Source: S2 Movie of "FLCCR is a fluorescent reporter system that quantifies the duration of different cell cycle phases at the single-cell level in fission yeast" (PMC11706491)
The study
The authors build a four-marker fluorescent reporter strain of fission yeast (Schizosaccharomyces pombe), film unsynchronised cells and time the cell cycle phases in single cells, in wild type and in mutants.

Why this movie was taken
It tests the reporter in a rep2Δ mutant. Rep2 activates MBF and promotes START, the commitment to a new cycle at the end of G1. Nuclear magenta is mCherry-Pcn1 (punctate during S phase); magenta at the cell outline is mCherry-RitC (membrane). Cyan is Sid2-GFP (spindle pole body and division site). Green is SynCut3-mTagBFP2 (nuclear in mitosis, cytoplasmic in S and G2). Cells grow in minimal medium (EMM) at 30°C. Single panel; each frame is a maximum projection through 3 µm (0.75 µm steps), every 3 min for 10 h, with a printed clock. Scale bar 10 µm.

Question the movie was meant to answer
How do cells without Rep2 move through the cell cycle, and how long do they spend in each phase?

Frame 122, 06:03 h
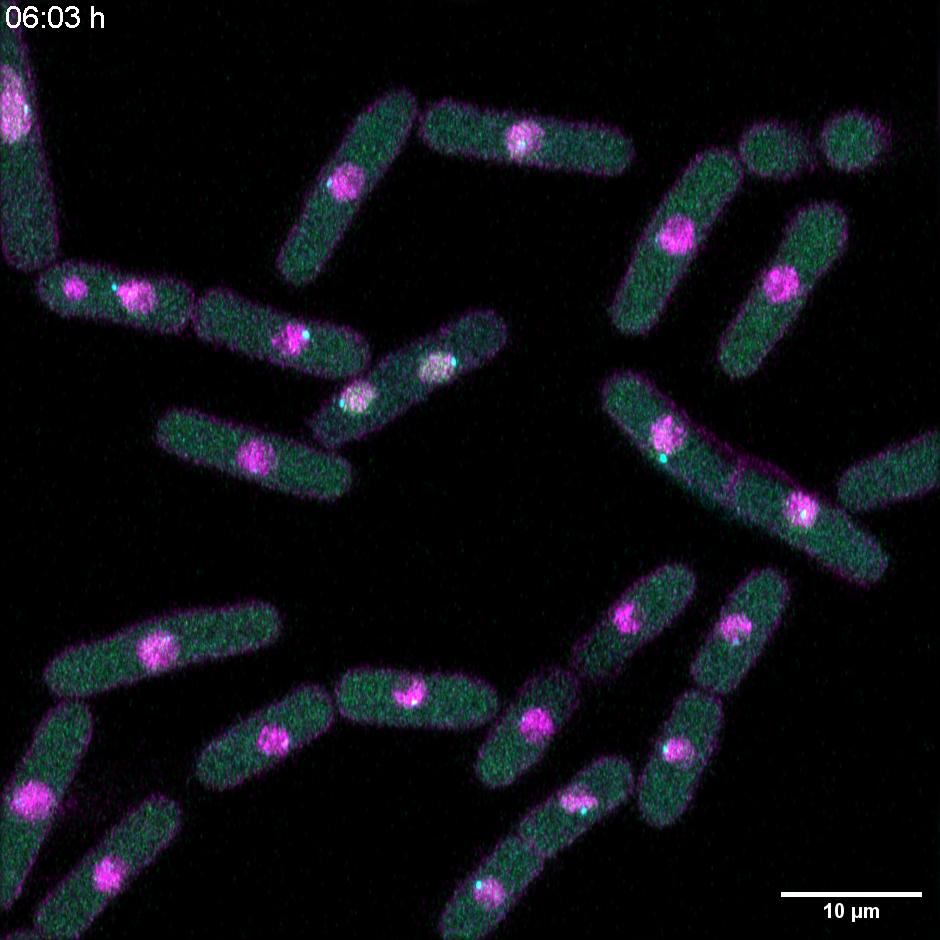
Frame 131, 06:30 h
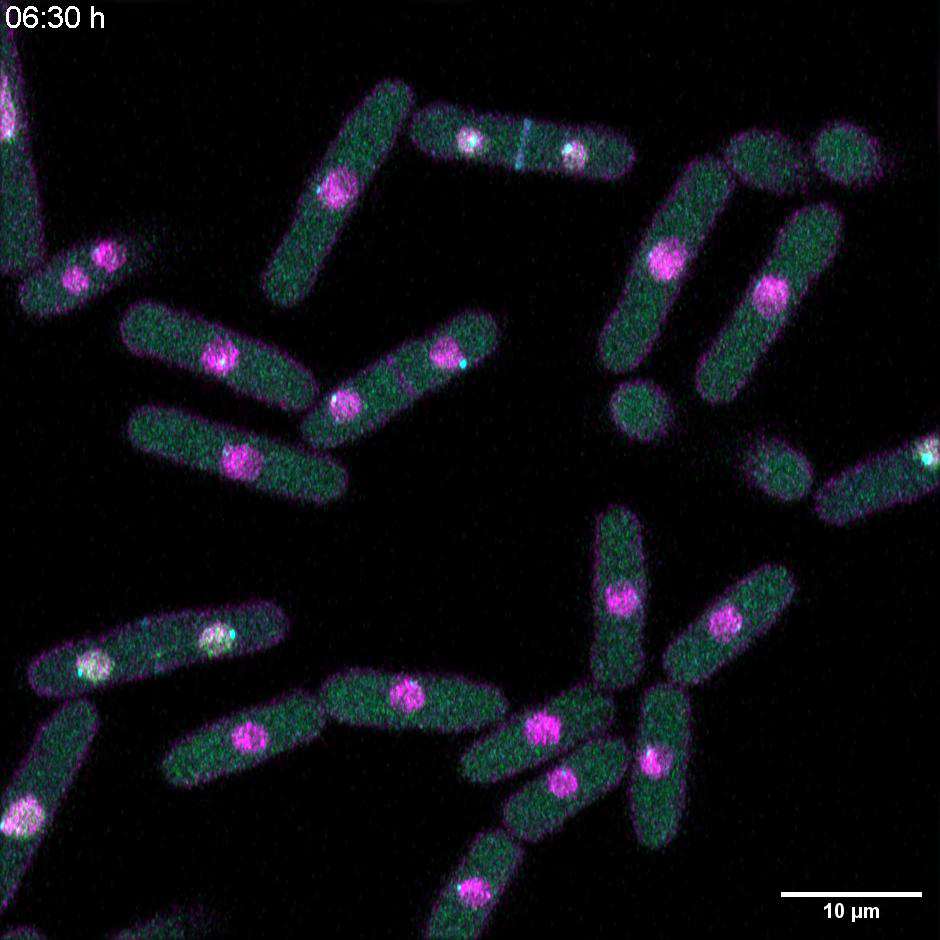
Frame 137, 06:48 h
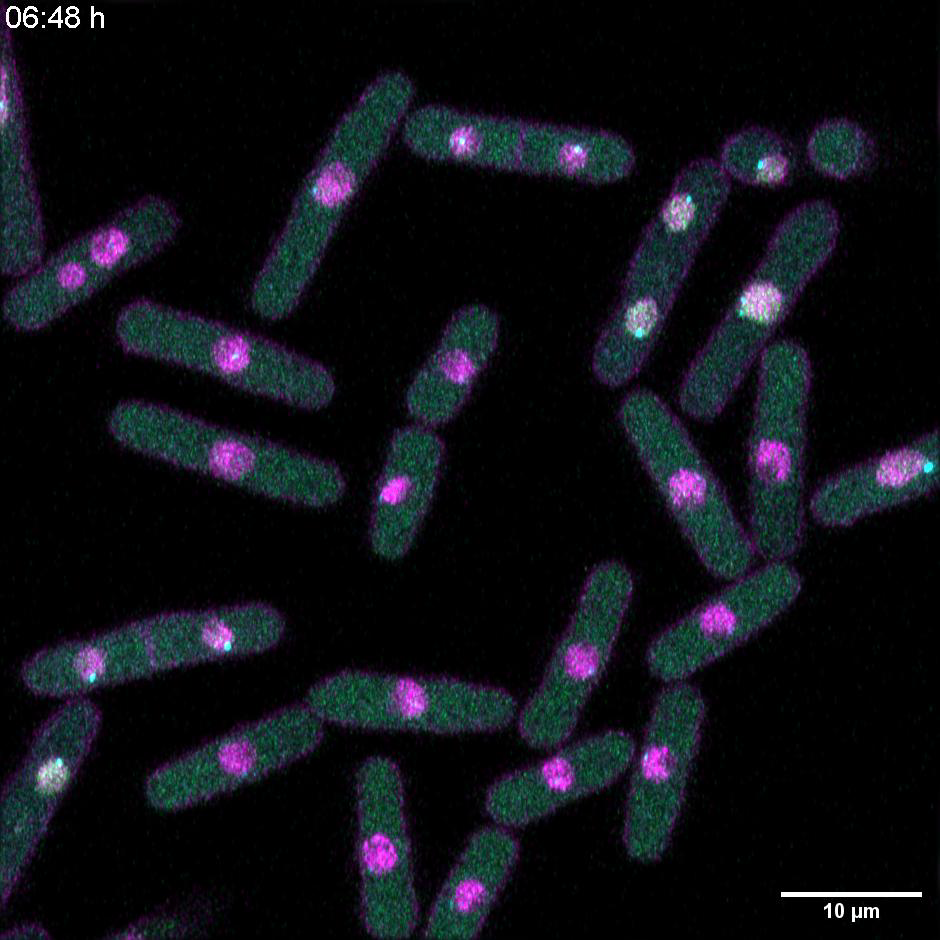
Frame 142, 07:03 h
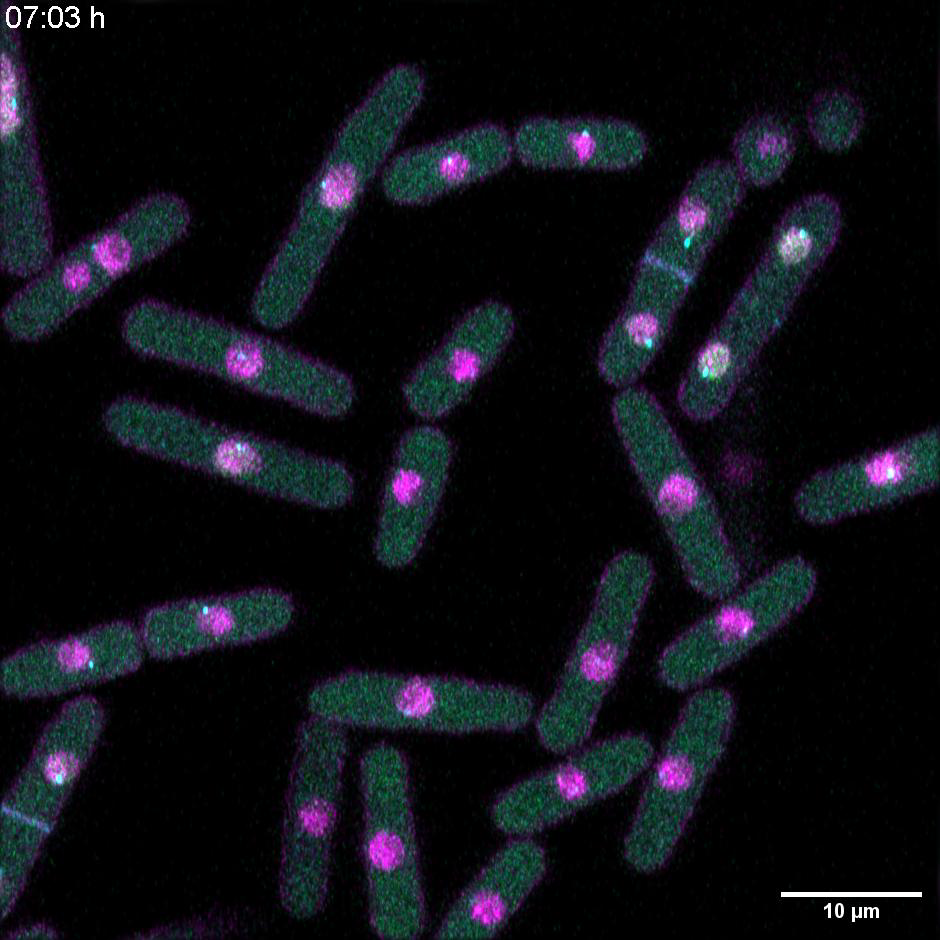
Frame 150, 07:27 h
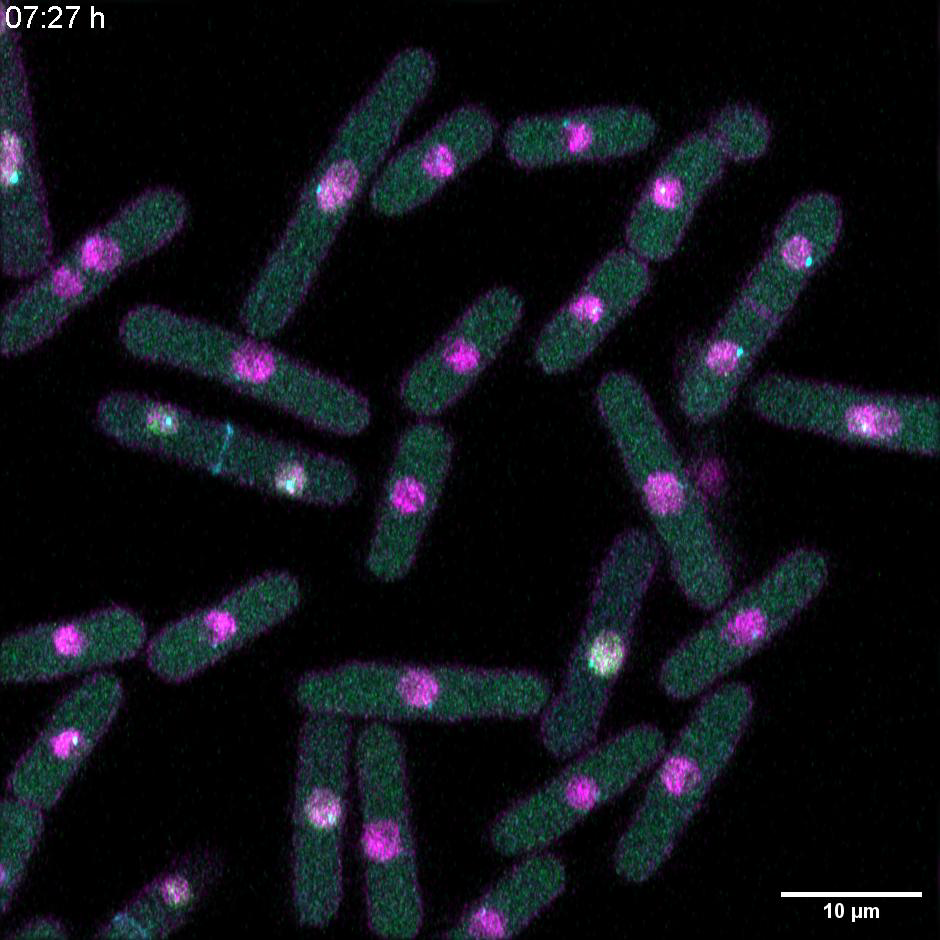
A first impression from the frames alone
A second nuclear body without a visible spindle pole persists for over 2.5 h, imports SynCut3 with the main nucleus, stays undivided, then gains a Sid2 pole beside it. Seen: from 06:03 the cell holds a larger Pcn1 body and a smaller one. SynCut3 rises in both by 08:06. Only the larger body stretches between Sid2 poles, one of which travels past the smaller body. By 08:30 Sid2 marks only the outer two of three bodies. The small distal mass then disappears and its Sid2 spot moves beside the middle body. Established: fission yeast mitosis is closed and each nucleus needs SPB-organised microtubules to segregate. Inference: the extra body may be a micronucleus with a working import barrier that reads the shared CDK state but cannot build its own spindle. A migrating pole may later associate with it. The notes record the failure but not a possible nucleus-pole re-pairing, which would be unusual.

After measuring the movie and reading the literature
The main nucleus leaked; the poleless one did not
In one abnormal yeast cell, a small extra nuclear body with no visible spindle pole kept its contents through a failed mitosis, while the large nucleus, which had a pole, emptied into the cell within minutes.

This is one cell and one mitosis, and the markers that would settle it (DNA, envelope, spindle-pole core, tubulin) are not in the movie.

A rep2Δ cell descended from a very long mother shows two nuclear Pcn1 bodies when it comes into focus at 06:03. It keeps them, about 3 µm apart, in 42 of 44 frames until mitosis. Its sister shows one nucleus. How the second body arose is hidden by tilt out of focus.

Both bodies follow the cell's mitotic state: the SynCut3-channel signal climbs in step to 107 and 106 at frame 165. The resolved Sid2 poles flank only the larger body, which stretches; one pole slides past the smaller body to the cell end with a thin Pcn1 mass. The smaller body does not divide. A separate nuclear fragment without a working pole is the best inference. Sid2 is too faint in interphase to prove absence, and a weak spot sometimes lies midway between the bodies.

Stable pole re-pairing is not supported. The free spot overlaps the body at frames 174-179, is 2.8 µm away at 180 and is near again at 182. The small nuclear mass it carried may have joined the body: the body gains about 15k units at that time, within its normal scatter.

The first reader missed a clearer event. At 08:33-08:39 the large pole-bearing nucleus falls from about 120k to 9k units of nuclear mCherry and leaves a thread at its Sid2 spot. Mean cytoplasmic mCherry rises from 33.8 to 43.4, while the cell average total does not fall (765k, then 788k; single frames scatter 716-832k). The pole-less body averages 75k before and 82k after. Two of two ordinary mitoses lack the step. Cytoplasmic signal was already somewhat high beforehand, and the cell later looks diffuse and detached, so a dying cell is a serious rival.

Why the small body was spared is untested. A pole inserted in the envelope makes a mitotic hole where Alx1 gathers; a pole-less body would lack one. One body against one nucleus cannot test this.

No sustained case appeared in the four other movies opened, so no link to Rep2 is shown. The text passages, Fig 2 and S2 Fig do not report it; other figures were not opened. Separate nuclear bodies and nuclear leakage are each known in fission yeast. What remains new is the contrast within one cell, as an anecdote.

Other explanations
(1) Free pole re-pairs with, or its thin nuclear mass joins, the extra body: about 12%. For: overlap at frames 174-179; middle body gains about 15k when the 18k distal mass disappears. Against: a gain of that size is within frame-to-frame variation (59-90k), and the spot is 2.8 µm away at frame 180.
(2) A second cell overlaps in projection: under 5%. For: crowded tilted cells. Against: one outline; bodies move together for over 2 h.
(3) Two lobes of one nucleus joined by an unseen bridge: about 12%. For: close spacing, same SynCut3 timing. Against: clear gap, and the main body moved off and emptied without emptying the small one.
(4) The upper nucleus simply left focus: about 5%. For: 3 µm projection, tilting cells. Against: its thread and Sid2 stay in view, cytoplasm brightens, average total does not fall.
(5) Dying or light-damaged cell: about 30% as cause of the leak. For: raised cytoplasmic signal before rupture, diffuse magenta and detachment later. Against as a full account: the middle body still holds Pcn1 at frames 174-186.
(6) The small body has its own weak or inactive pole: about 20%; not excluded.

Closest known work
Nearest opened: PMC2953530 (passages): S. pombe nuclear fission without spindle microtubules yields separate nuclear bodies; 98% of DNA masses carry an SPB. What is left: a body with no visible pole that keeps its Pcn1 while the poled nucleus of the same cell empties. PMC13169360 (passages): Alx1 gathers at the SPB-made mitotic envelope hole in S. pombe; a possible reason, no such cell in the passages. PMC11253665 (passages): nuclear leakage in lem2/bqt4 mutants, and missegregation or cut after Bqt4-IDR overexpression; leakage known, genetic cause differs. PMC4735346 (passages): barrier loss in S. pombe meiosis and envelope rupture in S. japonicus mitosis. Search openings only: PMC12714134 (enlarged nuclei, abnormal division), PMC6051344 and PMC6505630 (micronuclear chromosomes missegregate in animal cells), PMC8080619 (micronuclei rupture often; here the smaller body survived).

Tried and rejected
Stable re-pairing: not supported by the Sid2 track. Two pole-bearing masses leaking: narrowed to one, since the thin distal mass may have joined the middle body or left focus. Recurrence: none sustained in five movies. Origin: the upper half is out of focus at about 05:18-05:33 and near 06:00. First leak scan too loose, many small hits in every movie; only large areas kept. Repeated frames: differences never reach zero over 120-201. Segmentation failed at frame 166, and merged or enlarged at 181-184; these were left out of the totals. The neighbour control printed only to frame 172, so it does not cover the rupture; two ordinary mitoses serve instead.

